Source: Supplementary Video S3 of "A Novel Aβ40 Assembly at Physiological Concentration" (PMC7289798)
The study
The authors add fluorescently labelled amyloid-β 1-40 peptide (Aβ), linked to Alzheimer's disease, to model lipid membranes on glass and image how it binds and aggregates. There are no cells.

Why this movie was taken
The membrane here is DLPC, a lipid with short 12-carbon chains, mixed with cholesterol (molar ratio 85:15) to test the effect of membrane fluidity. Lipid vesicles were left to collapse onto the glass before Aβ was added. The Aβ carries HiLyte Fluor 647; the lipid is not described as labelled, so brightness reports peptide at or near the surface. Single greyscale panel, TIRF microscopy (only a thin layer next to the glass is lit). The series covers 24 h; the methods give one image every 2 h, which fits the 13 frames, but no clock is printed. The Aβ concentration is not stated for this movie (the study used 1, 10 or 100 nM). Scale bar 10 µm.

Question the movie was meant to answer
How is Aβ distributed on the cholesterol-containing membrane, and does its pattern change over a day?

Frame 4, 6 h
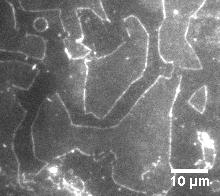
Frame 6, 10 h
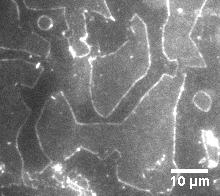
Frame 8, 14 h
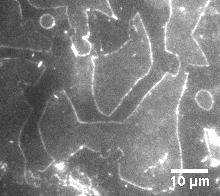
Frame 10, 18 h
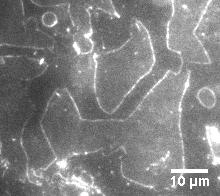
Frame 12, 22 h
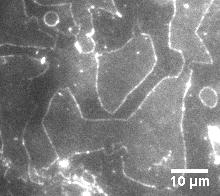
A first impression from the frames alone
The loop's edge shortens greatly, but its Aβ line does not obviously brighten. Seen: the loop goes from round (about 50 µm²) at 4 h to a triangle (about 20 µm²) at 6 h and a stable oval (about 17 µm²). For near-round shapes this means roughly 40% less perimeter. By eye its line looks no brighter at 6-24 h than at 4 h. Inference: if Aβ were fixed to the edge and carried along, it should concentrate on the shorter edge. A steady line brightness suggests that peptide leaves as the edge shortens and that edge density is set by exchange or by a limited number of sites. This bears on the sliding-or-rebinding question the notes left open.

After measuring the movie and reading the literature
Shrinking membrane island loses amyloid, rim not brighter
When one island of membrane lost two thirds of its area within four hours, the amyloid-β line around it did not brighten, so about half of the rim's signal disappeared instead of being packed onto the shorter rim; how it left was not seen.

Amyloid-β gathers as a bright line on the rims of membrane islands. Here one island shrinks abruptly, a natural test of whether the peptide is a fixed cargo that crowds together or an amount set by the rim. It is a single loop, and the experiments that would prove exchange (bleaching it, washing out free peptide, faster imaging, labelled lipid) cannot be done on these files.

The observation holds for 1 of 1 closed loop. Between 4 and 8 h the rim shortened from 25.3 to 14.7 µm and the area fell from 49.7 to 16.1 µm². Signal per length was 172±8, 175±13 and 159±13 at 4, 6 and 8 h, and about 157 afterwards; integrated rim signal fell to about 54%. Eleven choices of line and background window give the same answer, with the late value 0.90-0.93 of the start. Retained peptide would have brightened the line 1.44-fold, then 1.72-fold; synthetic lines of about that size were detected. Clipping reached at most 1.2%, and reference rims rose slightly. The stated refutation, constant integrated signal, is not met.

The interpretation is partly supported. Rim signal was lost: seen. The 6-h rim lies mostly in new positions and is not dimmer there, which suggests refilling from solution or membrane: inferred. But a membrane sheet cannot compress by 60% (established knowledge), so membrane probably left too, perhaps with its peptide. The two-hour gap hides the order. Exchange and a limited number of sites are not separated.

Several measurements narrow the claim. Relative to reference rims the loop ends about 15% dimmer. Rims in one frame differ, so there is no common density. A retracting patch tip in the same movie did not concentrate peptide, but its new edge (128±27) looks dimmer than an unmoved one (181±19), with noisy traces. In the cholesterol-free movie S2 one growing loop kept its signal per length from 75 to 199 px, then lost 25% in the next frame, with 9-25% clipping; later loops fade and leave dots. No other movie opened gives a measured closed-loop repeat.

The source paper already reports exchange at static edges: the same rings return after bleaching, and none are seen after buffer exchange. It plots contour length, but none of its figures, all opened, measures edge brightness during shrinkage or shows the cholesterol membrane. Annexin studies show patches that roll or shrink, in one case with material conserved.

Overall: a real, sensitive measurement of one event. Full retention of peptide on this rim is excluded; exchange is plausible, not shown.

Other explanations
1. A piece of membrane tore or peeled off with its peptide, as the main cause (about 25%). For: 60% area loss in at most 2 h, which a lipid sheet cannot achieve by in-plane compression (established knowledge); angular shape at 6 h; island-wide signal fell by about half. Against it alone: a torn edge would start bare, yet all of the rim is labelled at 6 h. It can act together with refilling. 
2. Peptide carried along and fully retained (under 5%): predicts 1.44x and 1.72x brighter lines; not seen, and the injection test shows it would have been. 
3. Partial carriage masked by bleaching, dimming or quenching (about 8%): reference rims did not dim, but self-quenching at higher density is untested. 
4. Rim peptide moved into the interior: interior excess per pixel was 15.7 (f2), 12.2 (f3), 18.1 (f4), 18.4 (f5), a small rise, but the whole-island total still halved, so at most a minor part (about 3%). 
5. Edge lifting or rolling out of the thin lit layer (about 4%): line stays sharp to 24 h; not directly testable. 
6. Clipping or uneven illumination (under 3%): at most 1.2% clipped; neighbouring rims steady. 
7. A different island replacing the first between frames (about 3%): 2-h sampling cannot rule it out.

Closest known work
PMC7289798 (source, opened in full) is the nearest. Same: Aβ40 on patch edges, growth and shrinkage, edge exchange after bleaching. Left as new: brightness per length through one collapse, and the halving of rim signal. 
PMC6037701 (opened, passages): annexins on free-edged patches; integrated membrane fluorescence conserved on rolling. Differs: labelled lipid, other protein, material kept. 
PMC5696365 (opened, passages): ANXA6 shrinks supported islands by folding. Differs: no edge-density measurement in the passages read. 
PMC12735085 (opened, passages): AFM of Pep-1 at patch edges, erosion and rims. Differs: other peptide, no fluorescence. 
Seven searches showed no paper in titles or openings on Aβ edge density during patch shrinkage.

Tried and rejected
Small upper-left loop as fixed control: trace unstable (perimeter 11-16 µm), dropped. Zigzag patch's lower edge: 114, 107, 117 over f2-4, then 69-130; no brightening but small displacement and faint. Retracting tip of a large patch: no brightening, new tip possibly dimmer, too noisy to count as a repeat. S2 growing loop: near-constant from 75 to 199 px, then 25% lower in the next frame; 9-25% of core pixels clipped. S2 small ring: perimeter nearly constant, 15-75% clipped, tests nothing; its signal per length falls from 631 to 509. Transfer to the nearby bright mass: clipped pixels rise smoothly (88, 122, 137, 149, 164, 176 over f2-7), no jump at the collapse, though clipping limits this. S2 dotted remnants were seen, not measured.

